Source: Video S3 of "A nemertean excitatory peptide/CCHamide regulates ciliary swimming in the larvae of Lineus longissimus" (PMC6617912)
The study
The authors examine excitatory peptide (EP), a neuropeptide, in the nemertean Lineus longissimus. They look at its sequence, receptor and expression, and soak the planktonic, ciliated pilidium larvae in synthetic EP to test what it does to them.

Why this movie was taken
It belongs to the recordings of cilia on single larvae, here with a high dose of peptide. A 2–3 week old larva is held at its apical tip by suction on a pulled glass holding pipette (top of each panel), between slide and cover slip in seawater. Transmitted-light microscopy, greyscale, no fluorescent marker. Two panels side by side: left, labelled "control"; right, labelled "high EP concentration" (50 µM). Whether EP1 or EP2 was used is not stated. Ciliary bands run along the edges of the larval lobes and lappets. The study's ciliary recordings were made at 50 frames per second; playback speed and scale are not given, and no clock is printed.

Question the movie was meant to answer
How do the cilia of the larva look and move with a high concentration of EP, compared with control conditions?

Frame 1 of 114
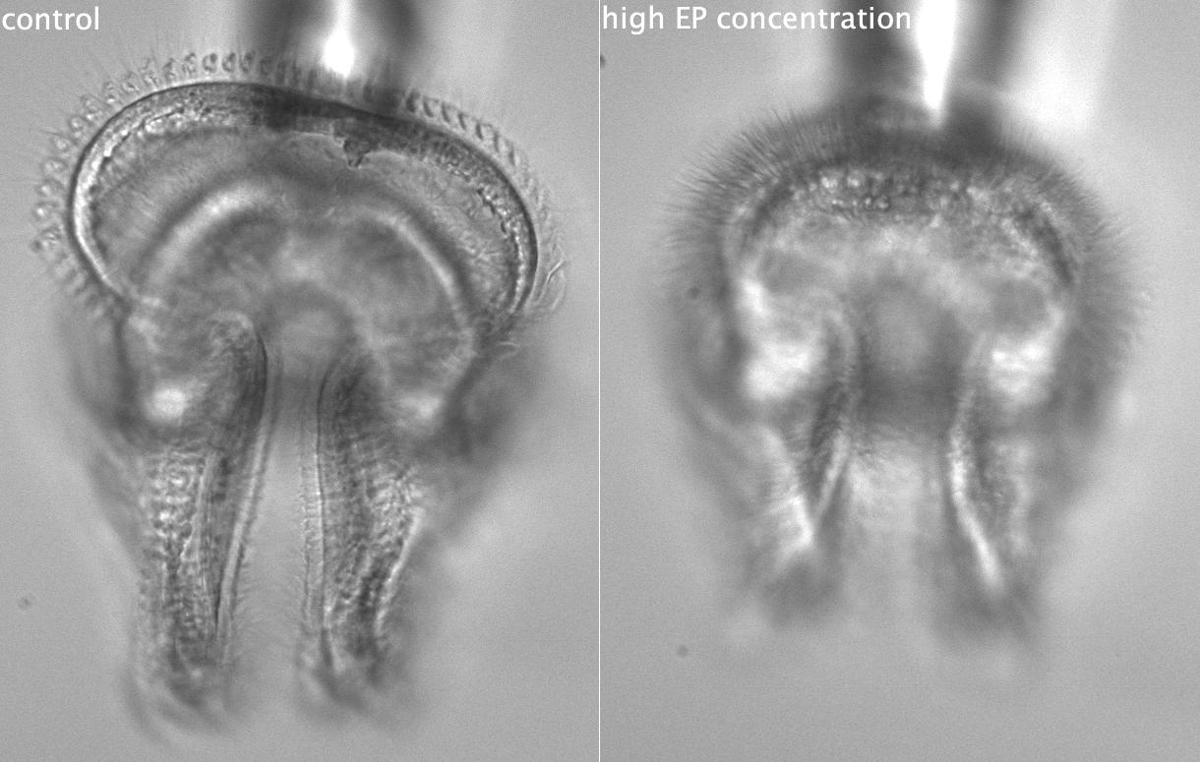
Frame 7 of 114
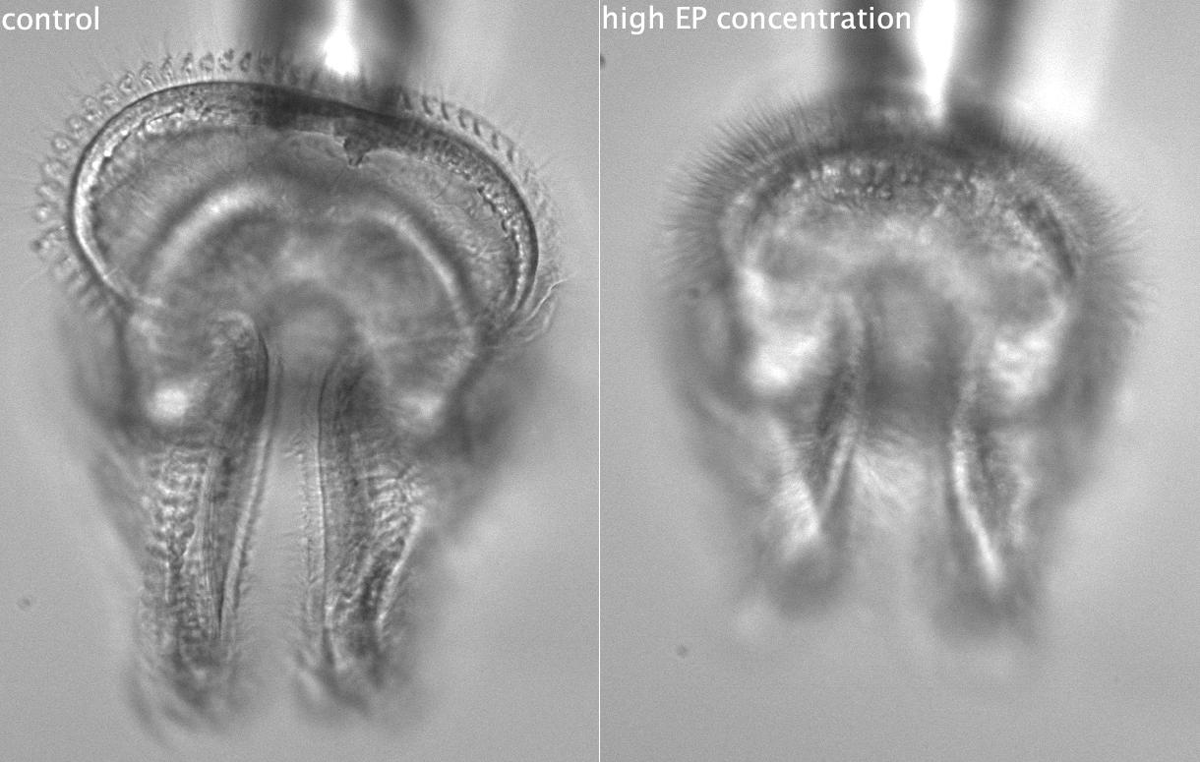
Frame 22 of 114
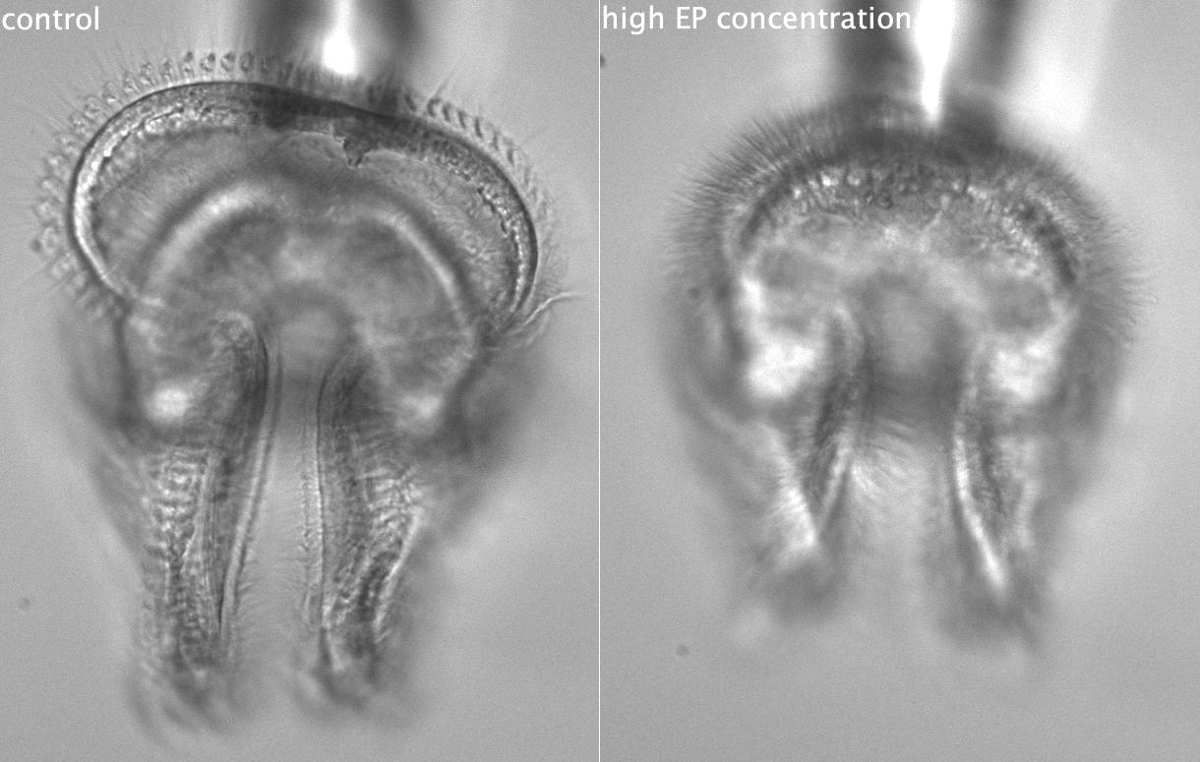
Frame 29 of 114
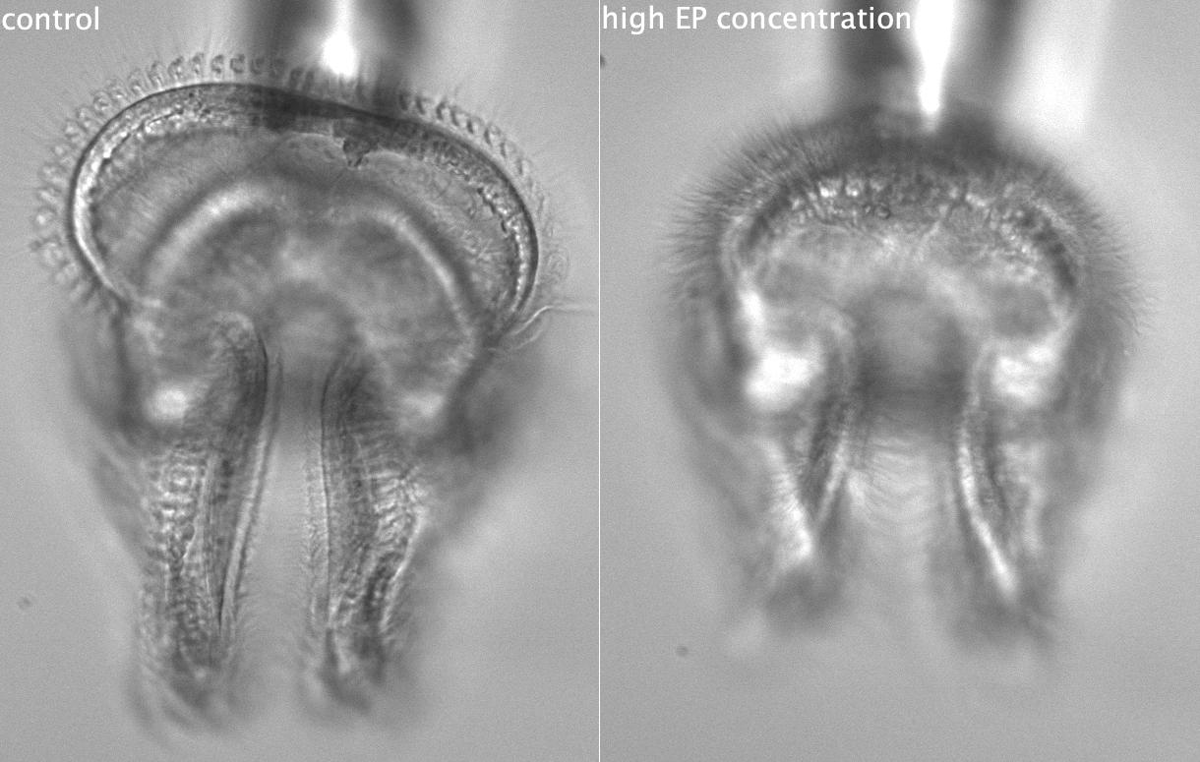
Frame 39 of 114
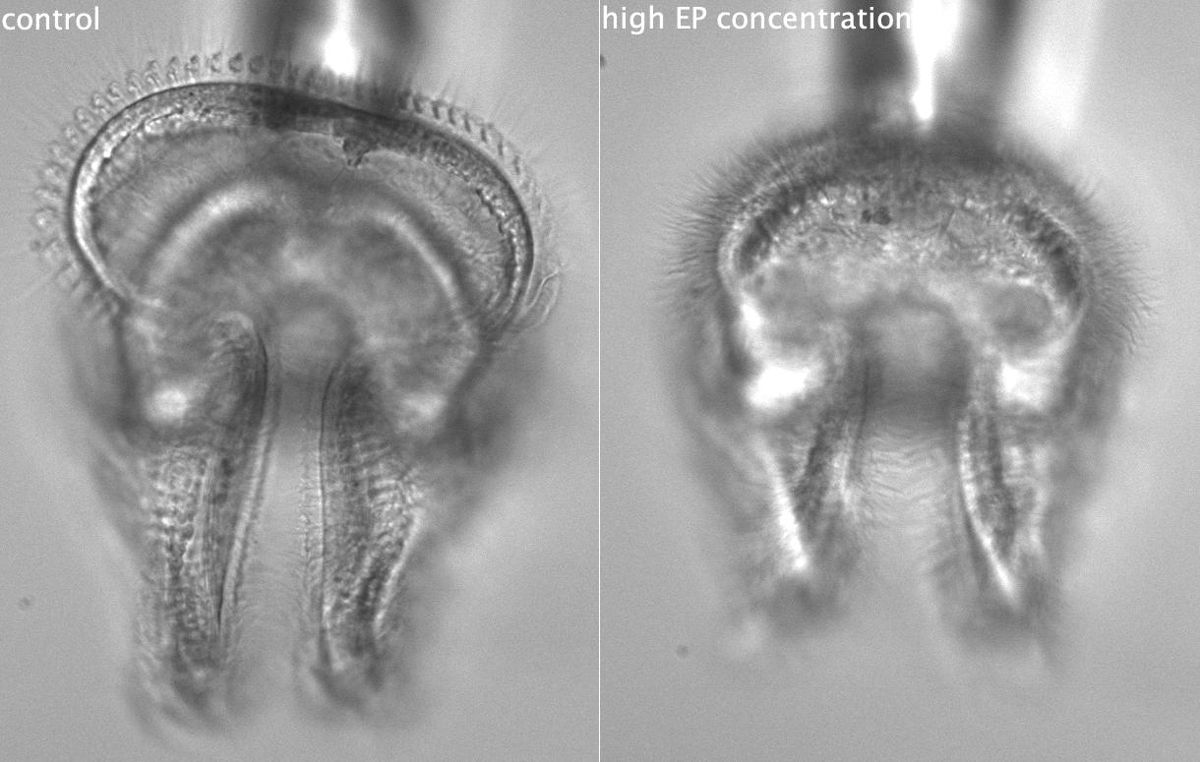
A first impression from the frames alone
Cilia stay outstretched but waver out of step, which is neither arrest nor a normal beat. The control dome shows evenly spaced curls in every frame. The EP dome carries near-straight shafts without curls. Their lean and clustering change between frames, including while the body is nearly still (44-73). A faster full beat should still leave some cilia curled at any instant. Inference: stroke amplitude or the recovery bend has collapsed while the motors remain active. Either high-frequency small vibration or irregular bending would fit. At lower doses in this species the peptides are reported to raise beat frequency, so this could be a different high-dose regime.

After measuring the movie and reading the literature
High peptide dose makes larval cilia stand, quivering
In one ribbon-worm larva given a high dose of its own neuropeptide, the swimming cilia lose their regular curling beat and stand out nearly straight while jittering out of step, which is what the authors themselves reported for this movie.

What cannot be settled comes first. There is one EP larva, no high-speed film, no washout from this dose and no control peptide, so whether motors drive the residual motion, how fast it is, and whether the receptor is responsible are untested.

In seawater the pilidium's marginal cilia beat as a row of evenly spaced hooks. With 50 µM excitatory peptide the fringe of the dome and lappet tips is made of near-straight shafts pointing outward, with no curl row in 38 of 38 frames inspected closely. A straightness index agrees on the left side in 31 of 31 quiet frames, but on the right in only 2 of 31, so the right side rests on the eye.

The rhythm is gone. The control dome shows a sharp peak near half a cycle per frame. The EP fringe shows none in 8 of 8 tests, while the control keeps its peak even when given the EP panel's own drift. The EP cilia are not still: consecutive frames correlate 0.67 after alignment to the body edge, where a static fringe with measured noise would give 0.91-0.96. The correlation falls only to about 0.5 by five frames, so shafts keep their general place while their detail jitters. Points along the EP fringe are correlated hardly more than blank background beyond a few pixels, supporting 'out of step'.

The interpretation is partly supported. Loss of the full stroke is well supported for this larva. Active motors are not shown: passive flutter of arrested upright cilia remains possible, and high-frequency content in single pixels is near blank level. The control is sampled about twice per beat, so faster vibration cannot be measured here. A natural stall, known from pilidium feeding, is a weaker rival.

At 5 µM EP2, in one larva, curls persist and the apical peak rises from 0.218 to 0.251 cycles per frame and returns at washout. No other movie contains the high dose; Fig. 5E is the only second view.

The source paper reports the finding outright: at 25 µM or more the cilia stop beating rhythmically, stand up straight and vibrate at high frequency, citing this movie, with before-and-after images of one band. The reader's 'neither arrest nor a normal beat' is the authors' own result. What is left is modest: rhythm and coordination are now measured, and the stated frequency is unquantified. The dose is hundreds of times the receptor's half-activation level. Low interest as a discovery.

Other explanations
1. Faster but otherwise normal beat, blurred or aliased: about 4%. For: coarse sampling, overlapping cilia. Against: no curls in 38 of 38 frames, no peak in 8 of 8 tests, shafts sharp in single frames; paper reports loss of rhythm.
2. Upright arrest with passive flutter (suction, thermal motion, flow from other cilia, body jerks) as the source of the jitter; it does not contest the straightening: about 20-25%. For: correlation stays near 0.5 at lag 5, power is weighted to low frequencies, high-frequency content near blank level. Against: jitter persists while the edge moves only 0.11-0.15 px/frame, and neighbours do not move together as in bulk flow. Not excluded.
3. Focus or view difference: about 3% as whole explanation. For: panels differ, and the right-side index is weak. Against: shafts persist through the EP panel's focal change; Fig. 5D/E matches the view.
4. Natural or handling-related ciliary stall: about 10%. For: pilidia pause the primary band for up to a second after capture, and idle inner-band cilia 'meander like strands of wet hair'; contraction-linked arrests increased with time on the pipette. Against: here it fills the clip on dome and lappets, and the authors link it to dose. Clip length in seconds is unknown.
5. Non-specific high-dose effect or toxicity: cannot be separated from receptor action; no scrambled peptide, and no washout from this dose in the passages read.

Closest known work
Nearest: PMC6617912 (source, opened): same larva film, dose and reading. Left over: a spectrum, a coordination measure, and the note that the vibration frequency is not verifiable from this file.
PMC3751302 (How the pilidium larva feeds, opened): another pilidium; brief pause of the primary band after capture and undirected wavering of the idle inner band; no peptide.
PMC7017327 (review, opened): calcium-linked coordinated arrests and peptides that change arrests or beat frequency; no upright vibrating state in the passages read.
PMC8557429 (nemertean neuropeptides, opened): cites the source; nothing on vibration found.
PMC5612019 (Trichoplax peptides arrest cilia; not opened, abstract opening): peptide-induced arrest in another animal.

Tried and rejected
Whole-panel frame differences: dominated by EP body motion. Kymographs along pixel columns: uninformative. Straightness index: works on the left, fails on the right (2 of 31 frames). Beat hidden by drift: rejected for a beat of control strength, by imposing EP drift on the control. Jitter as camera noise: rejected, static fringe plus noise gives 0.91-0.96 against 0.67 observed. Repeated frames: consecutive differences never approach zero. Passive versus active motion, vibration frequency, washout and specificity: cannot be run on these files. Five searches and one on the species gave no closer case; they cover titles and abstracts only.

